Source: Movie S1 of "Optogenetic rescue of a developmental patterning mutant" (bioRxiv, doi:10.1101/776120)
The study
Normally the receptor Torso and its ligand Trunk (Trk) activate Erk at the two ends (termini) of the early embryo. The authors use embryos from trk1 mutant mothers, which lack this receptor-level signal, and add OptoSOS, a light-controlled tool that activates Ras/Erk. They vary the light and ask what each pattern does to development.

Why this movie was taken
It compares two OptoSOS-trk embryos over a long period. Top, labelled "OptoSOS-trk dark": no activating light. Bottom, labelled "OptoSOS-trk light": a 90-minute pulse of blue light at the anterior and posterior poles. Imaging is time-lapse DIC (transmitted light), with no fluorescent reporter; blue near the start of the movie marks the activating light. The printed clock, read as h:min:s, runs from 00:00:00 to 33:15:00, which suggests about 5 min between distinct frames (many frames are duplicates). No scale bar is visible in the first or last frame, and which end is anterior is not labelled.

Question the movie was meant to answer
How does the development of an OptoSOS-trk embryo given light at both poles compare with that of one kept without activating light?

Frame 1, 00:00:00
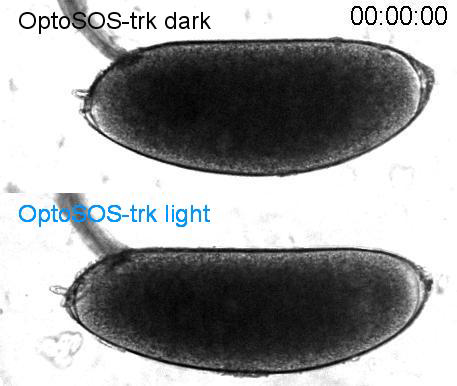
Each eggshell holds a very young Drosophila embryo, probably still a syncytium in which nuclei divide in shared cytoplasm. Yolk blocks transmitted light in the core, a paler, yolk-poor layer lines the surface, and neither cell outlines nor folds can be made out. The micropyle and the base of a dorsal appendage mark the anterior end and dorsal side of each egg, and both embryos lie the same way round.

In normal embryos, Trunk activates Torso only at the poles. Ras then drives Erk, which relieves Capicua repression of genes such as tailless and huckebein. Those genes specify terminal structures, including the posterior gut and parts of the head, and set up posterior midgut invagination, which accompanies germ-band extension. Embryos from trk mothers lack this cue, though other maternal patterning systems remain.

OptoSOS bypasses the receptor: blue light recruits the catalytic part of SOS to the plasma membrane, where it activates Ras. The experiment asks whether a simple light pulse at both poles can replace the natural terminal signal, or whether development needs its graded form.

At time zero the two embryos look alike in stage and organisation, with no visible effect of light. Erk activity itself cannot be seen here, so morphogenesis must serve as the readout.

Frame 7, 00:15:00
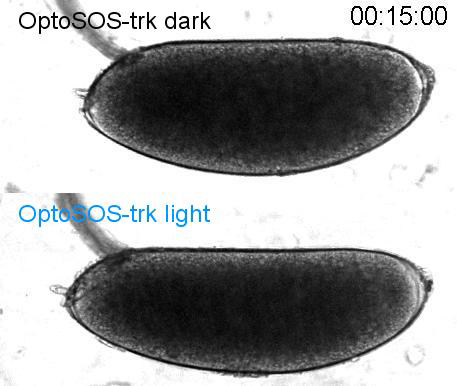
Both embryos probably remain in the syncytial cleavage phase, with no lasting change in organisation over these 15 minutes. The yolk granules shift slightly, but the yolk-poor surface layer stays continuous and similar in the two embryos, and no cell outlines, furrows or clear pole cells can be made out.

In wild-type embryos, early nuclear cycles take roughly 8 to 10 minutes at 25 °C, so one or two rounds could pass here unseen. The nuclei have no label, and yolk hides those deep inside. The small yolk movements may reflect cytoplasmic flow driven by these cycles, but they are too slight to time a division.

No mark of activating light appears over the poles of the lower embryo yet, so the pulse may not have started. Even once Ras and Erk are active, their target genes must be transcribed and cells must form before shape can change, so similarity now says nothing about rescue.

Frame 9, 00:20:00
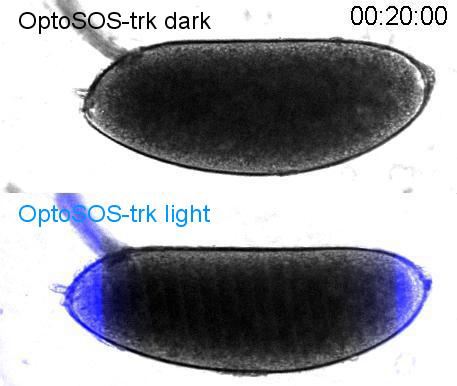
The lower embryo is now receiving its substitute terminal signal: the activating-light mark appears between 00:15 and 00:20 as two caps, each covering roughly the last tenth of the egg. In other OptoSOS work, SOS reaches the membrane within about a minute and Erk follows within minutes, so Ras/Erk signaling is probably rising at both poles, although nothing here reports it.

Each cap ends at a fairly abrupt edge, unlike the graded activity set up by Trunk and Torso. This makes the input close to all-or-none in space. The response could still be softer, because light scatters in yolk and active Erk can probably spread through the shared cytoplasm of a syncytium.

Neither embryo has visibly changed shape or formed cell outlines, and the dark embryo keeps the same yolk arrangement. That fits a signal acting first through Capicua and transcription, with morphogenesis to follow later.

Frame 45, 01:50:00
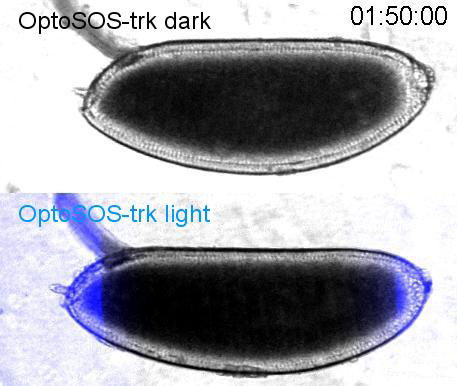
Both embryos leave the syncytial phase and begin packaging their nuclei into cells, so this step needs neither Trunk nor light. Pole cells bud at the posterior end, first clear near 00:50 in the dark embryo and by about 01:05 in the lit one. This fits their dependence on maternal germ plasm rather than Torso.

Yolk then withdraws from the surface, and by 01:20–01:35 a regular palisade lines each egg, marking nuclei that have reached the cortex and are elongating, probably in cycle 14. In the dark embryo, a fine line within the pale layer is probably the front of membrane furrows growing inward between nuclei. It is less distinct in the lit embryo, which may lag slightly or lie in a different focal plane.

The light mark persists at 01:50, so the pulse has spanned pole-cell formation and much of cellularization, roughly when terminal genes are normally induced. Neither embryo has folded, so any difference in fate remains hidden until gastrulation.

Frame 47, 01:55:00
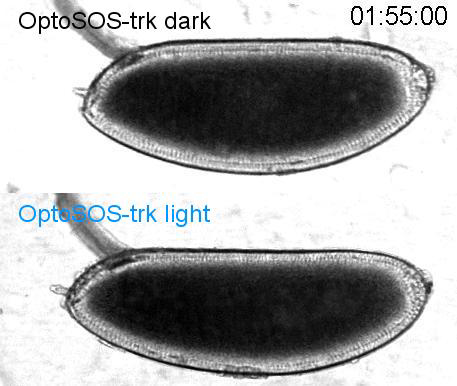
The lit embryo has now lost its substitute terminal signal: the light mark vanishes from both poles between 01:50 and 01:55, ending a pulse that began between 00:15 and 00:20, in line with the stated 90 minutes. In other OptoSOS work, SOS leaves the membrane and Erk activity falls within minutes of darkness, so Ras/Erk is probably already dropping, though nothing here reports it. From now on, any terminal development must rely on what the pulse left behind, probably tailless and huckebein transcripts and proteins and the gene circuits they started.

Both embryos are still cellularizing. The palisade of elongating nuclei and forming cells lines each egg, and in the lit embryo it continues into the anterior region that was illuminated, so the pulse has not grossly disrupted the blastoderm there. Pole cells remain at the posterior tip in both, and neither embryo has folded. The signal thus ends before gastrulation, leaving rescue untested.

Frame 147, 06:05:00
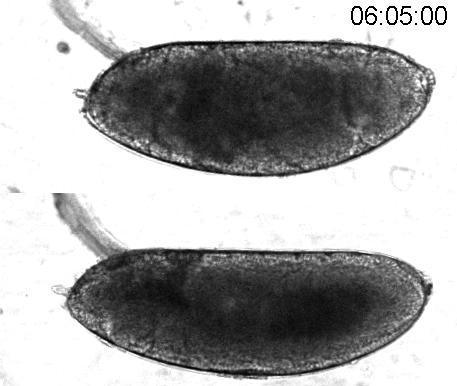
The two embryos part ways at gastrulation because only the lit one carries its posterior inward. Both first make similar folds: a cephalic furrow and several dorsal transverse folds appear by about 02:35 in the dark embryo and 02:40–02:50 in the lit one. A wild-type embryo filmed in the same study folds this way too, so these folds need no terminal signal. In the lit embryo, a pale patch in the posterior yolk is clear by 02:35, about 40 minutes after the pulse ended. A dorsal pocket holding a cell cluster, probably pole cells, follows at 02:50–02:55 and advances toward the head, crowding the dorsal folds toward the cephalic furrow. This is probably posterior midgut invagination with germ-band extension. By 04:00 the band's rounded front abuts the head, then barely moves through 06:05.

In the dark embryo the dorsal folds fade by about 03:00, no such pocket travels forward, and pale cells, probably pole cells, stay at the posterior tip. From about 03:20 a ventral cleft near the posterior end persists that the lit embryo lacks; the one near the head is probably the cephalic furrow. In torso-like mutants, which also lack terminal signaling, the posterior pole fails to move dorsally and the germ band buckles (PMC4636290), and unlit OptoSOS-trk embryos twist (PMC13252119). Intercalating trunk cells probably push against a fixed posterior here too.

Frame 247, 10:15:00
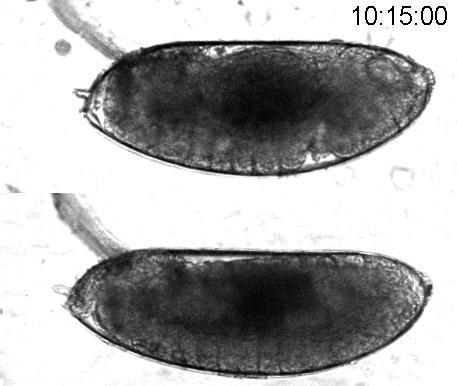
The lit embryo now shortens its germ band, while the dark embryo undergoes its own rapid rearrangement and segments its trunk without restoring normal layout. In the lit embryo, the band stays extended until about 08:10. By 08:50 a clear space has opened behind the head where its front had sat, and by 10:15 the yolk has gathered into a central dorsal mass, with regular ventral grooves. This is probably germ-band retraction: in wild type, segment cells change shape and amnioserosa helps draw the tail back, leaving a thin dorsal cover over the yolk. So the early pulse apparently supports later morphogenesis too, though completion of retraction is uncertain.

The dark embryo changes fastest at about 08:00–08:25, just as the lit band starts to retract. A deep dorsal fold opposite its posterior ventral cleft smooths out by about 08:35, and a dorsal space opens at 08:20–08:40 and fills again by about 08:55. Its twisted germ band is probably trying to shorten on roughly the normal schedule. Regular ventral grooves form by 08:50, as expected because trunk segmentation relies on other maternal systems. The ventral cleft opens, shifts toward the head by 08:10, then persists. Pale cells still cap the posterior tip, and a rounded structure of unknown identity lies beside them by 10:15. Its yolk also compacts centrally, so yolk position alone does not show retraction.

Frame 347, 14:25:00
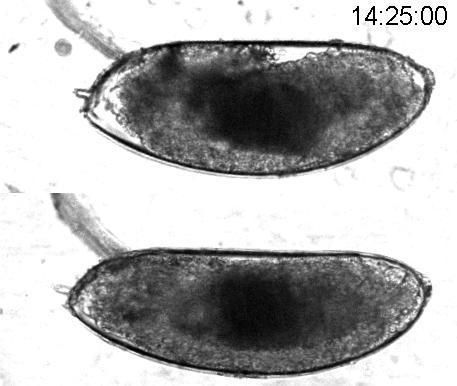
The lit embryo is probably completing germ-band retraction and sealing its back, while the dark embryo's dorsal and head tissue becomes more disorganised. In the lit embryo, the space behind the head deepens into a notch by 11:40, shallows by 12:20 and is nearly gone by 13:40. Wild-type embryos show such a divot between head and amnioserosa at stage 14 (PMC3998915), before epidermis is drawn over the yolk by its leading edge and the contracting amnioserosa. Its ventral grooves fade as its yolk condenses into a compact central block, probably being enclosed by midgut; gut structure itself is not resolved. Its head also draws back modestly from the shell, most at about 13:00–13:20, then largely refills the space. That fits the clypeolabrum's normal retraction from the anterior membrane (PMC3998915).

The dark embryo's posterior ventral cleft closes by about 12:20, but its head pulls back from about 11:40 much further, leaving roughly three times the clear space by 14:25 with no sign of recovery. Head withdrawal is therefore normal in kind but not in extent. A dorsal gap also opens, and by 14:25 it has ragged edges and a dark cell clump, over a broad, oblique yolk. Closure or head involution may be failing, perhaps with cell loss, though these images cannot show cell death. Thus the brief pulse's benefits extend hours beyond gastrulation.

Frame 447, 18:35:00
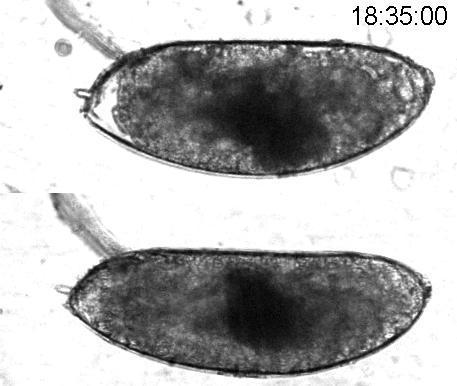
The lit embryo goes on enclosing its yolk in an orderly way, while the dark embryo narrows its dorsal gap around a disorganised interior. In the lit embryo, a last thin dorsal slit over the yolk shows at about 15:05 and is nearly gone by 16:30–17:10, and the yolk narrows to a compact, tilted block set off from the ventral surface by paler tissue. This fits late dorsal closure with midgut surrounding the yolk, and the tapering outline recalls the triangular midgut of wild-type stage 15 (PMC3998915), though no gut wall is resolved.

In the dark embryo, the ragged gap narrows steadily to a slit by about 17:10–17:50, and the slit is still there at 18:35. Closure may be late, or displaced tissue may simply fill the space. Its yolk moves ventrally and reaches the ventral edge by about 16:30, where it stays. A twisted body or misplaced midgut is probable, since trk embryos lack posterior midgut. The head draws back furthest at about 16:20, its front rounding into lobes, then begins to move forward again, recovering roughly 40% of the space by 18:35. So head movement is late and exaggerated rather than simply arrested, although its organisation remains abnormal.

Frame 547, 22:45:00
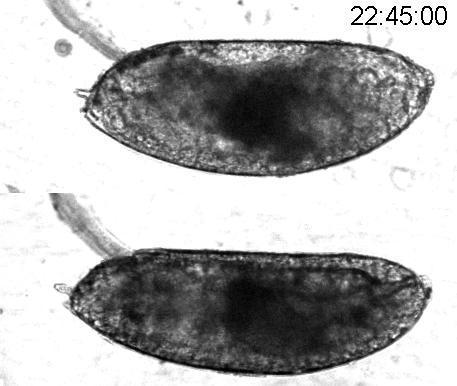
Both embryos start to move in jerks, probably their first muscle contractions, but only the lit one goes on to fill visible tracheae. Still until then, lit tissue begins shifting back and forth between images at about 18:40–19:15, and dark tissue at about 18:55–19:10, while both shells stay fixed. In wild type, muscle twitching begins at stage 17, shortly before the tracheae fill (PMC3998915). The dark embryo has therefore probably made working muscle on much the same schedule, without terminal signaling.

Between 20:00 and 20:20, a sharp dark line appears beneath the lit embryo's posterior back, joined by a fainter one, and both run toward the tail tip and persist. In wild type, gas replaces liquid in the tracheal trunks late in stage 17, and gas scatters transmitted light strongly. These trunks open at the posterior spiracles, which unlit OptoSOS-trk embryos do not form (PMC13252119), so the pulse probably rescued a terminal structure, although the spiracles are not resolved. The lit embryo's yolk mass also broadens toward the tail, perhaps as gut reshapes.

The dark embryo's lobed head closes the gap to the shell by about 20:00, but without recognisable head structure. A pale dorsal pocket widens from 19:20 and persists over its still unpartitioned yolk. It shows no comparable airway despite moving, so what it lacks is organisation rather than contractility.

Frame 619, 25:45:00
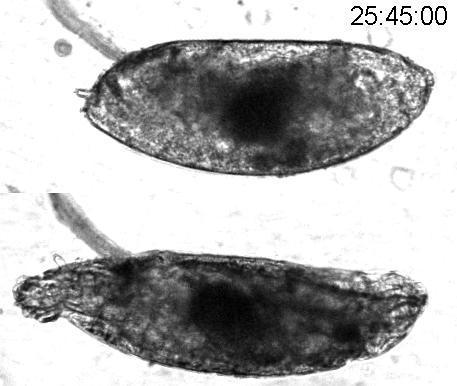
The lit embryo is hatching, the strongest sign so far that a 90-minute pulse can stand in for the natural terminal signal. Its body stays within the shell through 25:40 while the gut and yolk masses shift, more strongly from about 24:30, probably moved by muscle contraction. By 25:45 the head protrudes through the anterior end, the micropyle is pushed dorsally, and the shell is loose around the tail, which is still inside.

In wild type, larvae drive peristaltic waves forward and tear the vitelline membrane with their mouth hooks. Escape therefore implies working muscles and nerves, and probably a usable head skeleton, part of which trk embryos normally lack, although the hooks are not resolved. The dark tracheal line still reaches the tail.

The dark embryo stays enclosed, although its tissue keeps jerking back and forth, probably through continued muscle contraction. Its yolk rounds into a central mass, with a smaller ventral lump separating by about 24:15, but no larval body plan emerges. Contraction alone is therefore not enough to hatch; the muscles have no properly formed head and tail to work with.

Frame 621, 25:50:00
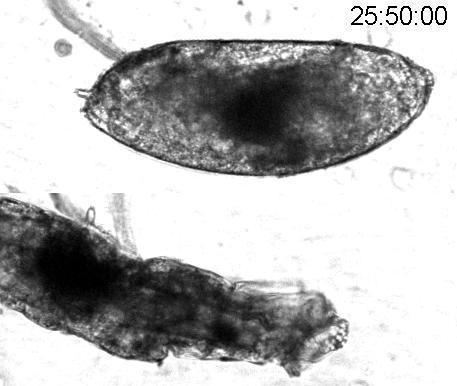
The lit larva drives itself much further out of the eggshell within five minutes, so its body-wall muscles and nerves can apparently sustain coordinated, forceful movement. Its head and front trunk have passed out of view. The main yolk mass has moved from behind the dorsal appendage base to ahead of it, while the smaller dark mass toward the tail follows. Their joint forward shift fits yolk carried inside the gut of a moving larva rather than leaking out. In wild type, waves of segmental contraction and cuticular denticles provide thrust and grip; both are probable here but unresolved.

The body narrows near the appendages, probably where it squeezes through the torn shell. Behind it the emptying shell crumples, and a second appendage comes into view as the shell shifts. The tail probably remains inside, so hatching is not yet complete.

The dark embryo stays enclosed, with only a slight redistribution of its contents.

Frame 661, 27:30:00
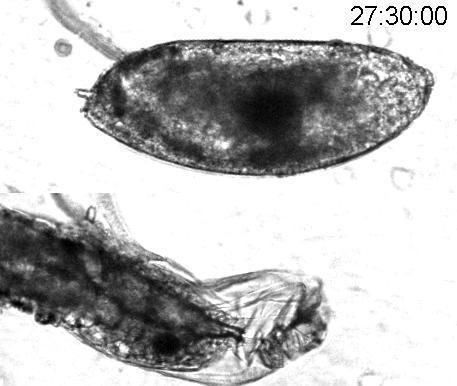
The lit larva stalls part-way out for about 80 minutes, then starts to pull its tail forward in steps. It is not paralysed during the stall: the small dark mass near the tail rocks back and forth by a few percent of an egg length, ending at 27:10 about where it began. It then lurches forward by about a tenth of an egg length in five minutes and by a little less by 27:30, leaving crumpled shell behind. Repeated effort against friction, from the torn shell or mounting, explains this better than simple weakness, though neither is excluded.

As the tail draws away, two dark tracheal trunks can be seen converging on a pointed, forked tip. This is probably the posterior spiracles, which strengthens the case that the pulse rescued this terminal structure. The tail still seems surrounded by loose membrane, so exit is incomplete.

The larva's dense main yolk mass shrinks and blurs through 27:10, while pale rounded areas appear, probably gut loops. Gut contraction may be spreading or carrying the yolk forward, though body movement could also shift it out of focus.

The dark embryo stays enclosed. A dark patch near its anterior end comes and goes from about 26:30 and is strong at 27:10; with the rest of its tissue also jerking, this is probably displaced yolk or tissue pushed about by contraction, and no larval form appears.

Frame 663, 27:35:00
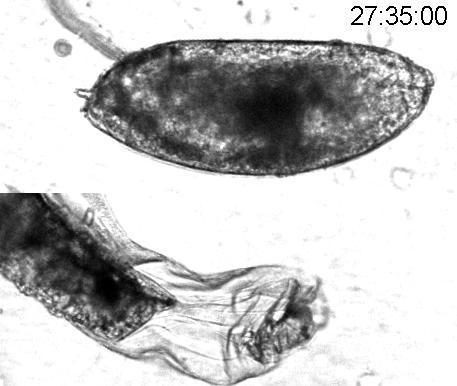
The lit larva resumes its escape, drawing its tail forward by about a fifth of an egg length in five minutes. This weakens the idea that it was simply too weak; the long stall may instead reflect intermittent effort, or friction from the torn shell or mounting. The small dark mass keeps roughly the same distance from the tail tip, so it is probably carried inside the hindbody, although it now lies closer to the tracheae, suggesting that the body has rolled or the gut has shifted. The trunk also bends dorsally, consistent with contraction of body-wall muscles.

The tail now has a clear outline, with the dark tracheae meeting at a dorsal point and a slanting face below it. This fits posterior spiracles above an anal region, both terminal structures, though neither opening is resolved. Empty, creased membrane trails behind, but the tail remains within its front part.

The dark embryo stays enclosed; its anterior dark patch becomes more diffuse, with no larval form emerging.

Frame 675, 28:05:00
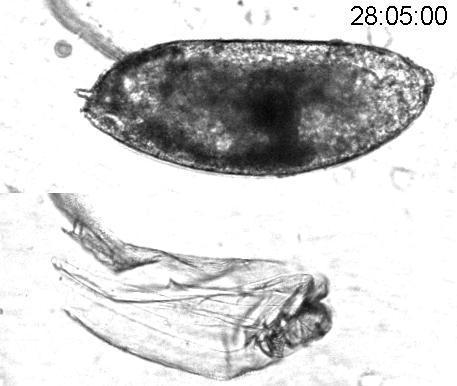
The lit larva completes hatching, so a 90-minute pulse that ended about 26 hours earlier has supported development all the way to a moving larva. It makes one more step forward by 27:40, about a tenth of an egg length, holds there until 27:55, turns its hindbody by 28:00 and is out of view by 28:05, so the final escape takes less than ten minutes. Folds along the ventral trunk probably reflect segmental contraction. Alternating pauses and rapid steps fit friction or intermittent effort rather than lasting weakness.

During the pause, at 27:50–27:55, the tail tip separates into two short prongs with dark tracheae leading toward them, strengthening the case for paired posterior spiracles. The shell left behind is torn open at the anterior and holds no obvious yolk or tissue, so the larva apparently left whole. Its later survival cannot be judged here.

The dark embryo stays enclosed around its central yolk, its tissue still jerking until about 28:00. A small pale pocket appears at its anterior ventral edge by 28:00, perhaps from fluid or tissue shifting, but no larval form emerges.

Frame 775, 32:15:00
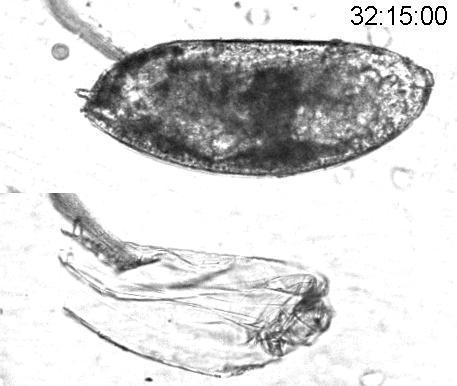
The dark embryo has probably reached a developmental dead end: more than four hours after its lit counterpart left, it still shows no larval body, gas-filled tracheae or hatching attempt. A simple delay is now less likely, although the two embryos need not have been exactly the same age.

Its movement is also running down. The jerking that had gone on for about nine hours drops abruptly at about 28:05, returns in weaker bursts from about 28:40, and dies away by about 32:10 while the shell stays fixed. These bursts are probably residual muscle contractions, so muscle apparently outlasts any prospect of hatching; exhausted stores or failing tissue could explain their end.

The central yolk mass keeps its position and rough shape but steadily pales, losing its darkest core by about 30:10, while the pale region behind it grows coarser. Several rounded outlines near the posterior end become clearer from 30:10 and persist. Yolk may be being digested or dispersing, and the rounded bodies may be droplets or swollen cells in degenerating tissue, but cell death cannot be established without a marker.

The lit larva does not reappear, and its empty shell only settles slightly, with no obvious tissue left inside.

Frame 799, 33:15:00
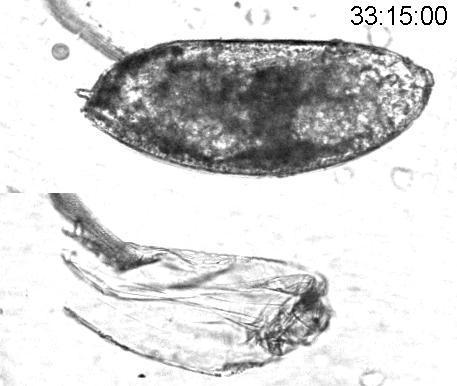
The dark embryo ends the movie without becoming a larva, and after the bursts of movement died away its interior is almost still. A dark patch beneath the anterior ventral surface breaks up between 32:15 and about 32:45, while paler, granular material spreads around a bright pocket beside it. The central yolk stays in place and the rounded posterior outlines persist with small rearrangements. Slow yolk breakdown, or fluid shifting through degenerating tissue, is probable; in this last hour nothing suggests muscle-driven movement, tracheal filling or hatching. The other shell remains empty.

Five hours after the lit larva left, the contrast supports the main reading: an approximately all-or-none 90-minute Ras/Erk pulse at both poles can replace enough of the Trunk–Torso signal for gastrulation, organ formation and hatching, so the natural graded input is probably not essential for these steps. The tissue's own response may still be graded, because active components can spread beyond a sharp light edge in a syncytium (PMC10028984). This is one embryo per condition, and adult survival is not tested here.

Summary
In normal embryos, Trunk activates Torso at the poles, and Ras/Erk then relieves Capicua repression of terminal genes. Both embryos lack Trunk, and OptoSOS replaces it in one: light marks both poles from between 00:15 and 00:20 until between 01:50 and 01:55. Pole cells, an orderly blastoderm, a cephalic furrow and dorsal folds form in both embryos, so these steps need neither signal. They diverge at 02:35–02:55, when only the lit embryo carries its posterior inward, probably as posterior midgut. It extends its germ band by 04:00, begins retracting it at 08:10–08:50, and probably closes its back by about 17:10. Its tracheae probably fill with gas at 20:00–20:20. It starts hatching by 25:45 and is out of view by 28:05. The dark embryo keeps its pole cells at the tip and develops a persistent posterior cleft, as expected if its germ band buckles or twists. It still forms ventral grooves by 08:50, and its tissue starts jerking near 19:00, as in the lit embryo, so it probably makes segments and working muscle. But its head and yolk are misplaced, movement dies away by about 32:10, and it remains unhatched at 33:15. Erk, Capicua and target genes were not imaged, so that chain comes from other work.

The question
The movie answers clearly for these two embryos: light at both poles allowed gastrulation, organ formation and hatching, whereas the embryo kept dark became disorganised and never hatched. The two look alike at 00:00 and 01:55, then separate at gastrulation (02:35–04:00). At 27:30 the lit larva is leaving with tracheae converging on a forked tail; at 33:15 its shell is empty while the dark embryo remains enclosed. As a general claim it is only partly answered, with one embryo per condition, no wild-type embryo and no illuminated embryo without OptoSOS in this movie. Later work reports full rescue in a proportion of such embryos and needing about 1 h of Erk activity, whereas 5 min can suffice for posterior spiracles (PMC13252119), so hatching is stronger evidence than the tail alone. Cuticle, feeding and adult survival are not shown, so "rescue to hatching" is the safe conclusion from these frames.

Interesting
First, the dark embryo starts jerking within about half an hour of the lit one and continues for some nine hours, with weaker bursts after 28:05, yet it never hatches. It probably has contracting muscle but no usable head and tail; I am fairly confident of the movement, less so of its muscle origin. Fast imaging of a muscle or calcium reporter would test this.

Second, the lit embryo begins posterior invagination about 40 minutes after its light ends. Target transcripts or proteins probably carry the instruction forward, although lingering Erk activity is possible. Capicua repression returns within minutes of ending optogenetic input in other work (PMC10028984), which favours the former. Live tailless and huckebein reporters, an Erk biosensor, and shorter or earlier pulses would distinguish these. I am fairly confident of the delay, less so of its mechanism.

Third, hatching begins more than five hours after apparent tracheal filling, and the larva then stalls from 25:50 until about 27:10 while still moving. This could reflect subtle head-skeleton or neuromuscular defects, but hatching time is highly variable even in wild type (PMC3998915), and friction or mounting could explain the stall, so my confidence is low. Timing many lit and wild-type embryos mounted alike, then examining mouth hooks, crawling and cuticles, would test it.

